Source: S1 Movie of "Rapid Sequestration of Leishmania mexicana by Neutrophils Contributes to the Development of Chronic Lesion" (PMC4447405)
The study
The authors inject the parasite Leishmania mexicana into the skin of mouse ears and test what neutrophils do early in infection, comparing mice with neutrophils to mice depleted of them by the 1A8 antibody.

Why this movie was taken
It is the control, with neutrophils not depleted, for a matching movie of a depleted mouse. A LyzM-GFP/CD11c-YFP double transgenic mouse received the control antibody RR3-16 and 10^6 metacyclic L. mexicana-DsRed in the ear dermis. At 24 h after infection the anaesthetised mouse's ear pinna was filmed by intravital 2-photon microscopy. Red is parasites (DsRed); blue is LyzM-GFP, with bright blue cells called neutrophils in the paper; green is taken to be CD11c-YFP, marking dendritic cells (inferred, since the movie caption gives no colour key). Single panel; printed clock 0 to 28 min, 29 frames, so about 1 min per frame. Scale bar 20 µm by the caption, but a related figure gives 50 µm, so the scale is uncertain.

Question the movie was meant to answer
Where are dendritic cells, neutrophils and parasites relative to one another at the infection site, and how do they move over about half an hour?

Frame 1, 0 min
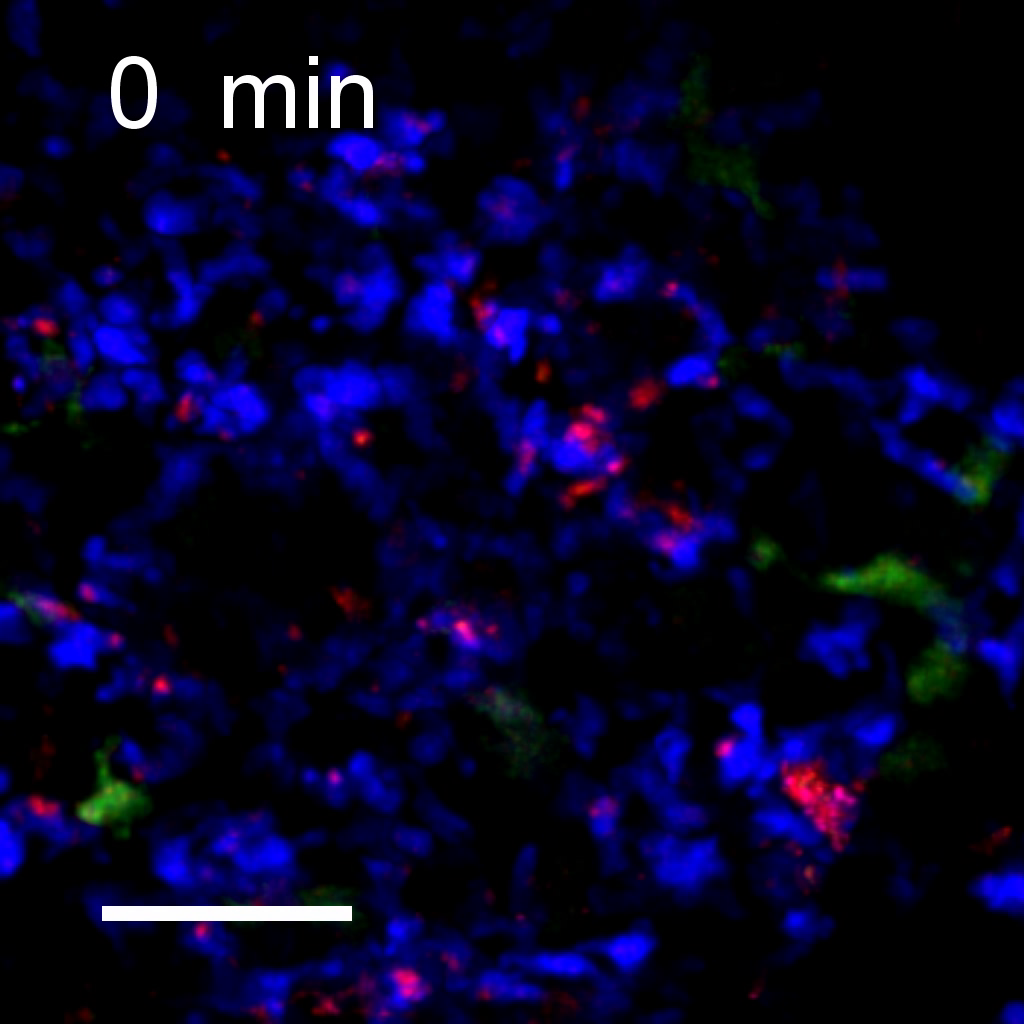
The mouse ear dermis is reacting to *Leishmania mexicana* 24 h after injection, and the site is crowded with LyzM-GFP myeloid cells. In skin generally, neutrophils leave vessels within hours of injury or parasite deposition, crawl to the site and engulf parasites. Monocytes and dendritic cells also take parasites up, and dendritic cells can carry antigen to the lymph node to prime T cells. Neutrophils might therefore hide parasites from dendritic cells, or alter dendritic cell recruitment and behaviour; this non-depleted mouse is the reference for that question.

The brightest LyzM-GFP cells, compact and often clustered, are those the paper calls neutrophils; the dimmer cells probably include monocytes and macrophages, which also express LyzM. DsRed parasites lie mostly against or overlapping LyzM-GFP cells, as in the centre of the close-up, suggesting uptake, though overlap in depth could look the same. One dense, granular DsRed patch may be a heavily loaded phagocyte or a parasite clump. The presumed CD11c-YFP dendritic cells are few and scattered, some elongated or branched, and most have little DsRed signal on them. Cell-poor gaps may be follicles or fat cells. The bright cells would be only about 5 µm wide with a 20 µm bar, so 50 µm fits neutrophils better. Movement cannot be judged yet.

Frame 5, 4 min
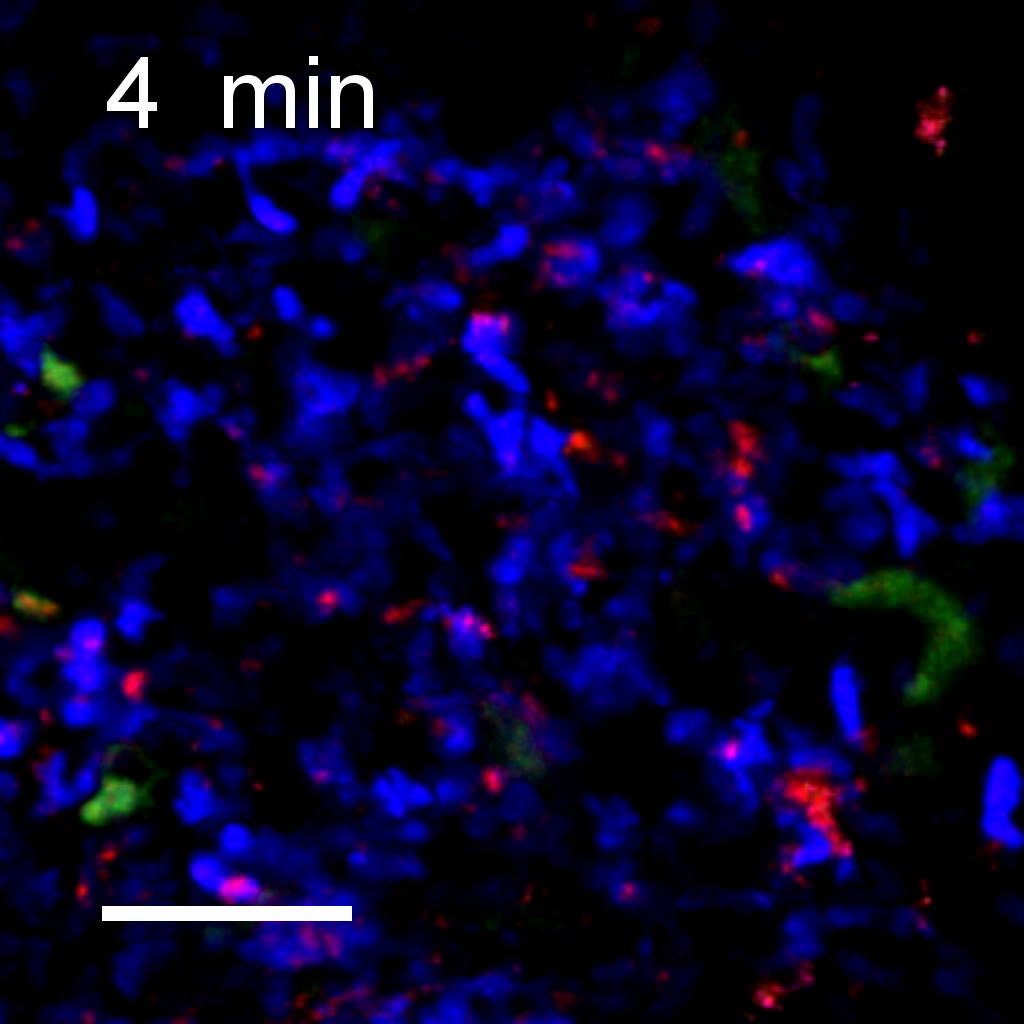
The LyzM-GFP cells are actively crawling and reshaping while the presumed dendritic cells largely hold their ground. Bright cells change outline and neighbours within a minute, too fast to follow most individually. One stretches and trails a thin tail, the polarised form typical of a migrating neutrophil. Yet a bright cell with DsRed capping one end stays almost in place while changing shape, so some parasite-associated cells are probably arrested.

In the central parasite cluster, the overlapping LyzM-GFP cell shifts away after 1 min while much of the DsRed stays. This weakens the earlier suggestion of uptake there: it may have been transient contact or overlap in depth. The dense parasite patch persists, changing only its outline.

The CD11c-YFP cells keep their positions. The curved one becomes a continuous arc, perhaps as an overlying LyzM-GFP cell moves off, and the branched one shows fine processes, consistent with local probing. A small CD11c-YFP cell near the edge overlaps DsRed, possibly carrying parasites.

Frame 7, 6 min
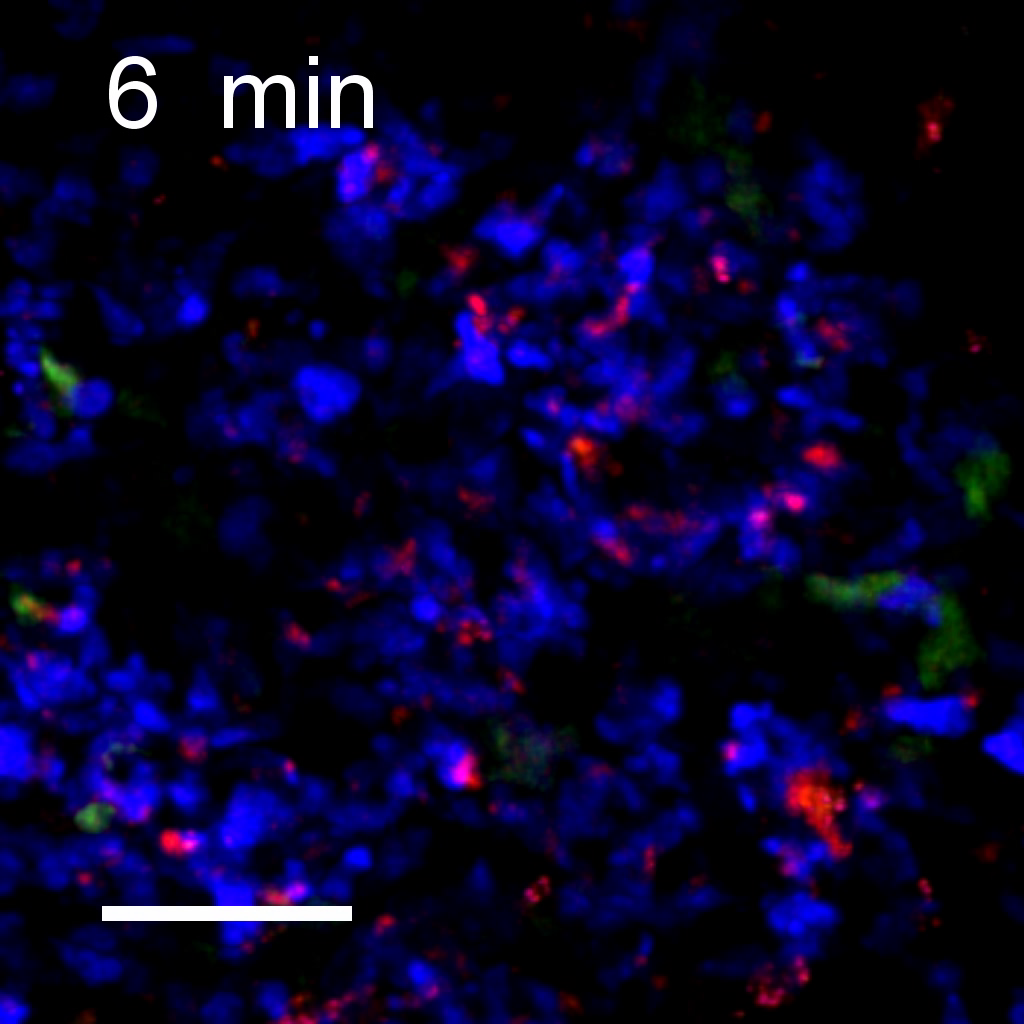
The LyzM-GFP cells keep crawling among DCs that barely move, so contacts between the two change from minute to minute. One bright cell, probably a neutrophil, reaches the bend of the curved CD11c-YFP cell by 5 min and lies across it at 6 min, apparently dividing it in two. This supports the earlier masking explanation for its broken outline, though contact cannot be separated from overlap in depth. The branched DC shows much less signal as LyzM-GFP cells with DsRed crowd it; it may be covered, retracting or leaving the focal volume.

Parasites behave in two ways. One central DsRed spot stays put while the bright cell beside it shifts or disperses, and the dense patch also persists. Nearby spots seem to spread toward the curved DC, some overlapping LyzM-GFP, so phagocytes are probably carrying them, although one-minute sampling leaves their identities uncertain. The DsRed-capped LyzM-GFP cell again reshapes almost in place, consistent with arrest.

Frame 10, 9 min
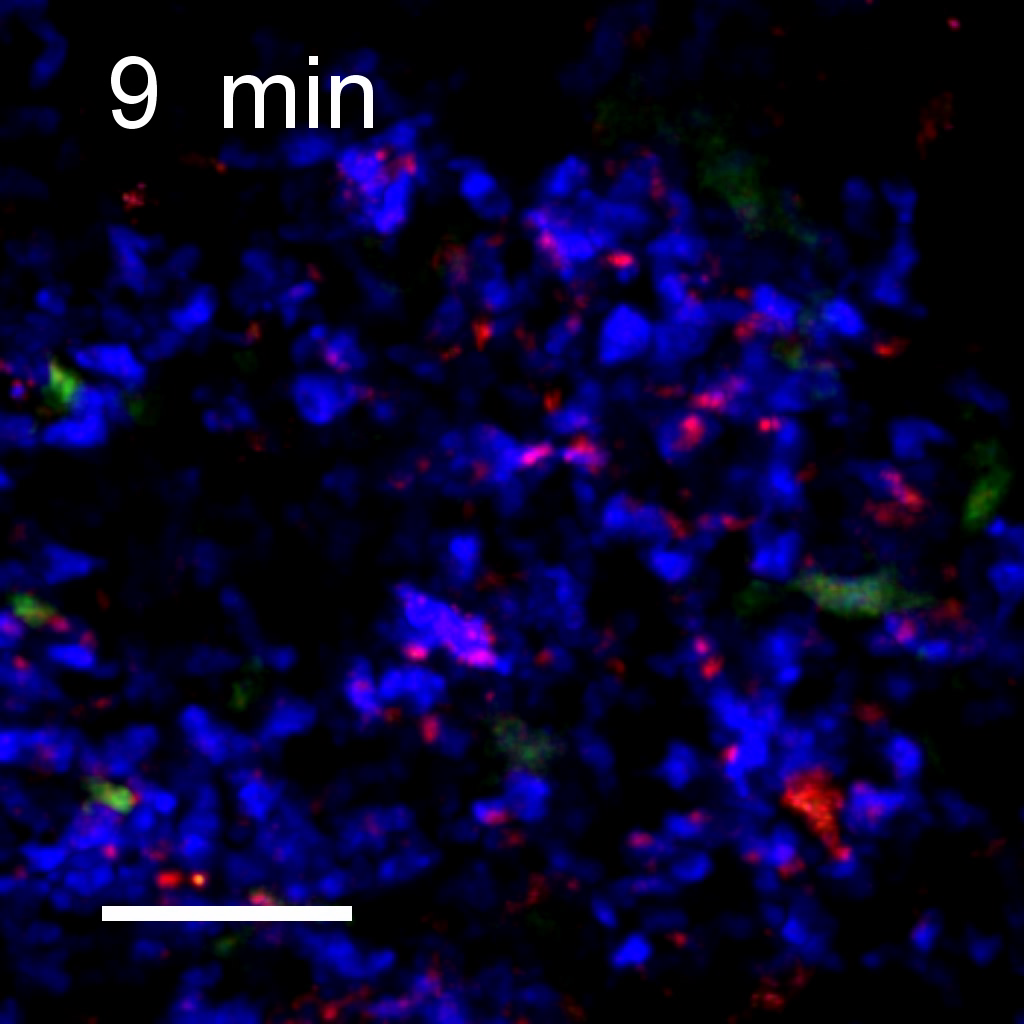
The presumed DCs still lie near their starting places, but their visible shapes change. The curved CD11c-YFP cell keeps a dimmer outer arm at 7 and 8 min, then the arm disappears within a minute, leaving a compact spindle at 9 min. It may have retracted the arm, or the arc may have been two cells, one of which left the focal volume. LyzM-GFP cells with DsRed crowd the arm at 8 min and lie near its site at 9 min, so masking also remains possible. The branched DC that dimmed at 6 min does not recover: its thin process shows briefly at 7 min, but only about a third of its original CD11c-YFP area remains, while LyzM-GFP cells now fill most of the space around it.

Near the field's centre, LyzM-GFP cells brighten into a tight cluster with DsRed throughout by 8 to 9 min. This overlap is stronger evidence for uptake than edge contact, although the cluster may contain several cells. Another LyzM-GFP cluster reshapes around DsRed without travelling, and the dense parasite patch also holds its position. Other DsRed spots shift between frames, probably carried by crawling phagocytes, so parasite-associated cells seem to be both arrested and mobile.

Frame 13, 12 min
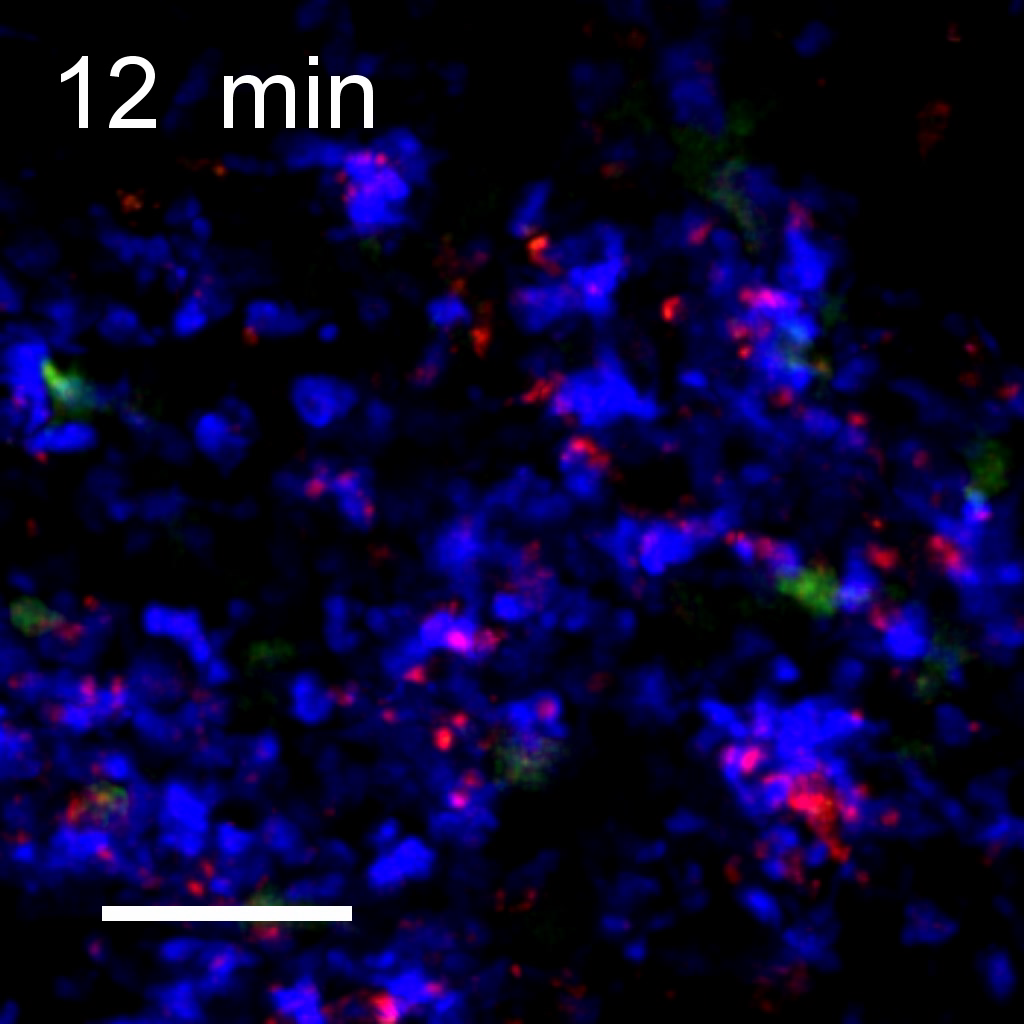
The LyzM-GFP cells are regrouping around parasites and DCs, as one cluster loosens and others build. The dense DsRed patch stays put while LyzM-GFP cells, some with DsRed, crowd its flank, where their signal peaks at 11 min about two-thirds above its starting level. In damaged tissue elsewhere, neutrophils swarm toward LTB4 released by their neighbours (PMC7372224); local recruitment like that is possible here, but chance traffic is not excluded. The central cluster loosens from 10 min, leaving DsRed spots beside a smaller LyzM-GFP focus, so it probably was several cells, and its overlap is weaker evidence for uptake than I suggested.

The DCs now begin to shift. The spindle-shaped DC moves about an eighth of a scale bar away from its lost arm between 9 and 12 min, though LyzM-GFP cells at both ends at 12 min blur the measurement. CD11c-YFP signal returns where the arm had been: a thin strand hooks back from the spindle at 10 to 11 min, and a faint separate profile lies there at 12 min. The arm may be refilling, or a second DC may occupy that place. Beside the cell-poor gap another DC spreads an arm from 11 min. The branched DC brightens partly at 10 to 11 min, then fades again at 12 min as LyzM-GFP and DsRed overlap it; no parasite transfer is resolved.

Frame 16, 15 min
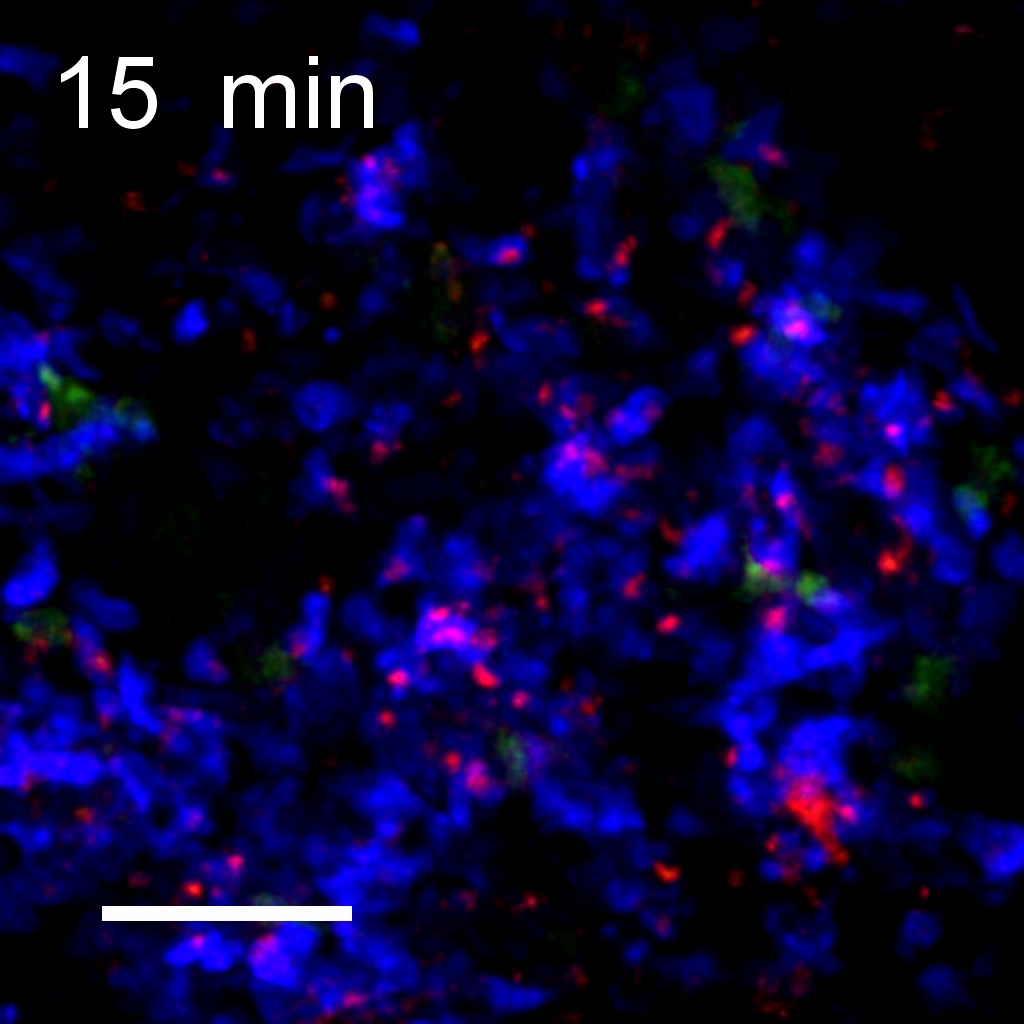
The spindle-shaped DC crawls while LyzM-GFP cells carrying DsRed signal press against it and cross it. It is still short at 13 min, then lengthens to about half a scale bar at 14 min, mainly by reaching forward at its near end, away from the lost arm. Its earlier shortness was therefore probably partly a real change of shape and not only masking. A LyzM-GFP cell with strong DsRed overlap lies along its flank at 13 min and over its upper edge at 14 min. By 15 min LyzM-GFP and DsRed signal nearly divides the DC into two lobes, much as at 6 min. If this is one phagocyte, its contact lasts at least two minutes, but parasite transfer is not resolved. A separate CD11c-YFP profile stays at the lost arm's site as the spindle moves away, favouring two DCs there.

Bright LyzM-GFP cells also fill the gap between this DC and the dense parasite patch, forming elongated, touching profiles by 15 min, while the patch stays put. At the branched DC's site the CD11c-YFP signal fades out by 15 min with LyzM-GFP cells still lying over it. The cell may be covered, may have left the focal volume or may have died. The DC beside the cell-poor gap, in contrast, spreads its arms from 13 min with its tip fixed, consistent with probing or uncovering.

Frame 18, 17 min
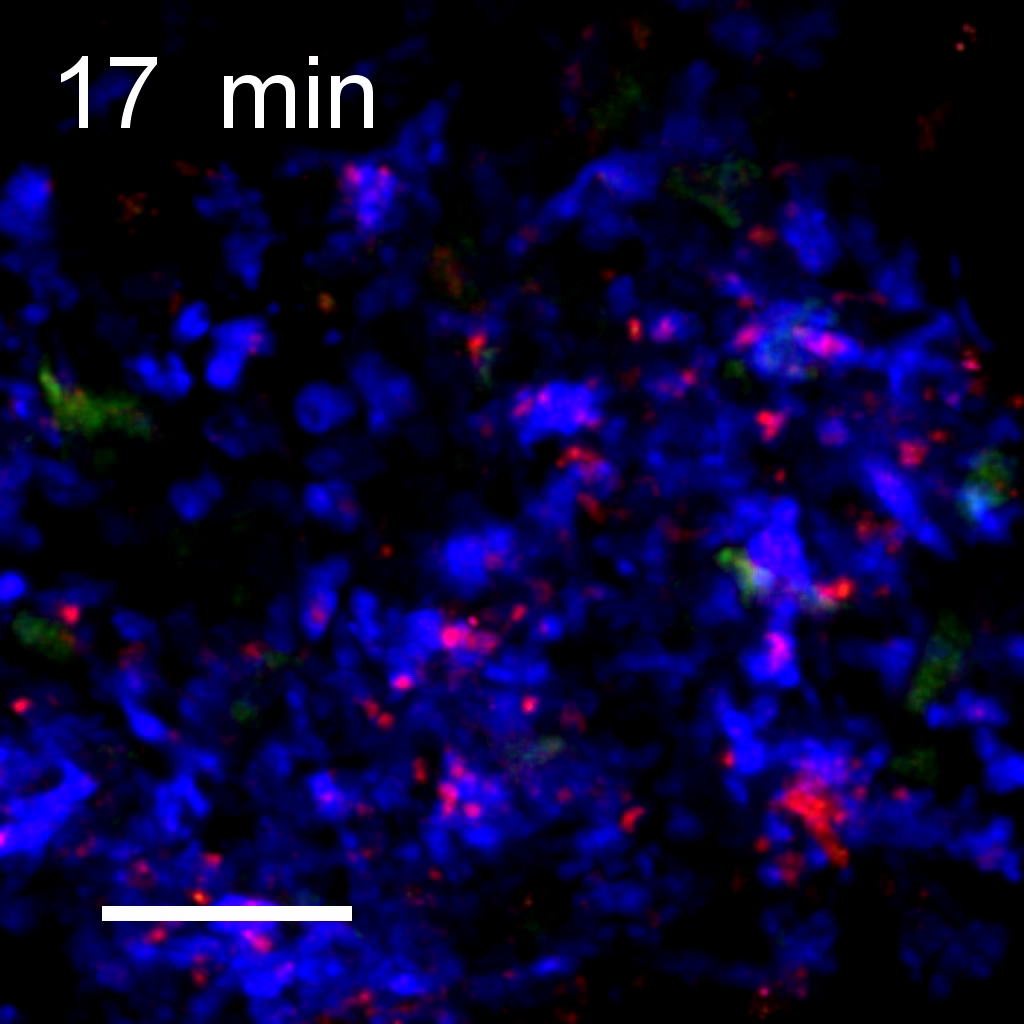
LyzM-GFP cells keep pressing around the spindle-shaped DC, so its exposure to parasite-associated cells now lasts several minutes, though perhaps through a succession of cells. A larger bright mass covers its middle at 16 min and becomes elongated by 17 min, while the two visible CD11c-YFP ends stay near where they were at 15 min. A DsRed spot just beyond the far end sits against that end by 17 min, probably carried by a dim phagocyte; contact is plausible, but uptake is not shown.

The bright LyzM-GFP bridge between this DC and the dense parasite patch narrows, then breaks up by 17 min, and signal around the patch falls slightly. Local traffic is therefore transient here, arriving and dispersing within minutes. Over the whole field, however, LyzM-GFP cells cover about a third of the tissue, up from a fifth at the start, while CD11c-YFP cover does not rise. Net recruitment into view is likely, although a slow shift in depth could add to it.

LyzM-GFP cells leave the DC beside the cell-poor gap, exposing its body and arms, so covering explains part of its changing shape. Others appear in the upper part of that gap by 17 min, making that part unlikely to be solid follicle or fat; they may have crawled in or risen into focus. The branched DC's signal stays absent.

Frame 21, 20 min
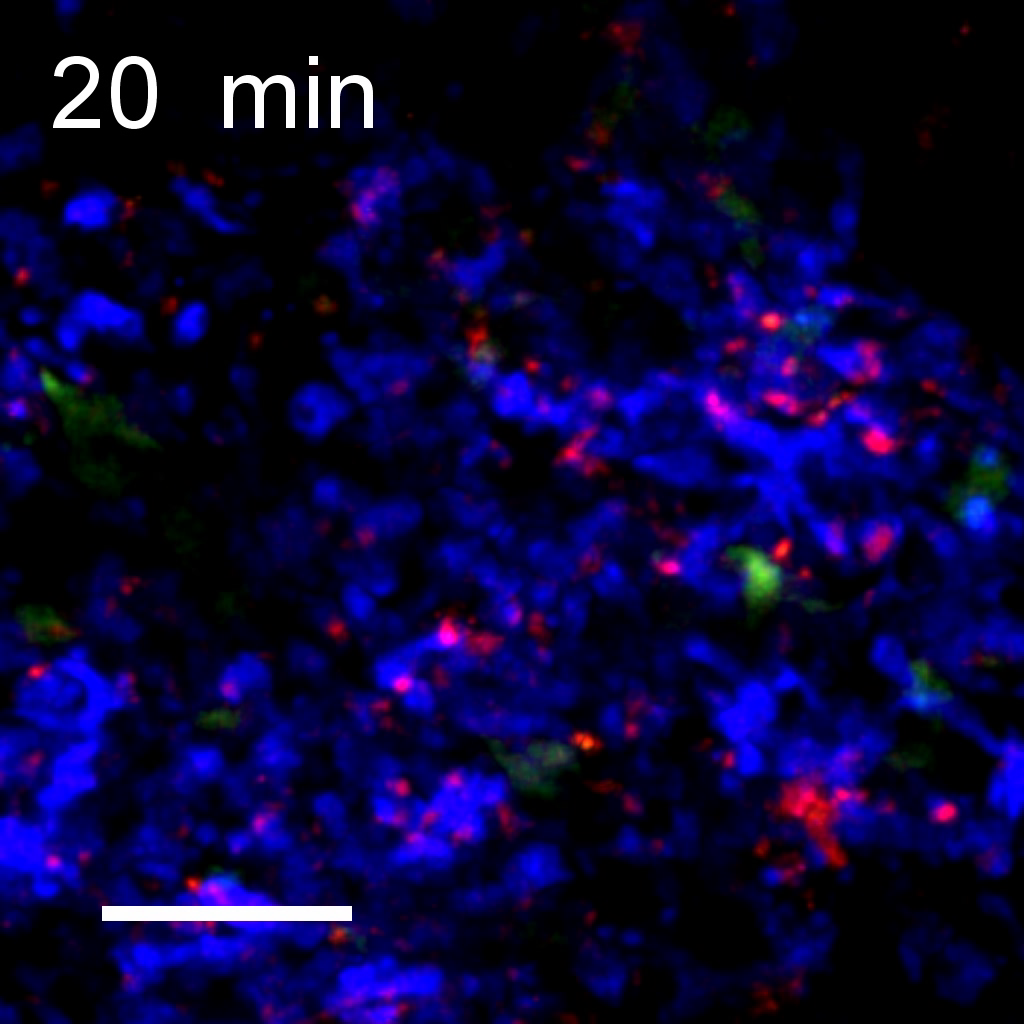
The LyzM-GFP mass over the spindle-shaped DC moves off by 18 min, uncovering a continuous CD11c-YFP cell. This strengthens the masking explanation for its earlier split outline. The DC now lies about 0.4 scale bar from its place at 7 to 8 min, while the dense parasite patch has not moved, so it has crawled and not drifted with the tissue. With its middle exposed it also changes shape: its far arm shortens and the body becomes compact, leaving only a faint process by 20 min. It is probably drawing the arm in, though tilt out of focus could look similar.

Parasites leave the DC's flank with a LyzM-GFP cell. A compact DsRed spot overlapping or capping bright LyzM-GFP signal just below the DC at 17 min travels about a quarter of a scale bar per minute through 19 min, the clearest sign so far of a phagocyte carrying cargo. The DsRed spot at the far arm moves the other way, stepwise toward the DC's body over 18 to 19 min, then lies just off its upper flank at 20 min. A retracting arm could have pulled an attached parasite, or a dim phagocyte could be carrying it. Its separation argues against the DC having engulfed it.

LyzM-GFP cells beside the DC join into a branched profile within about a minute, probably several elongated cells touching, with DsRed at one end. Others mass again in the gap beyond the dense patch, but around the patch itself their signal falls back toward its early level, so the crowding there was transient.

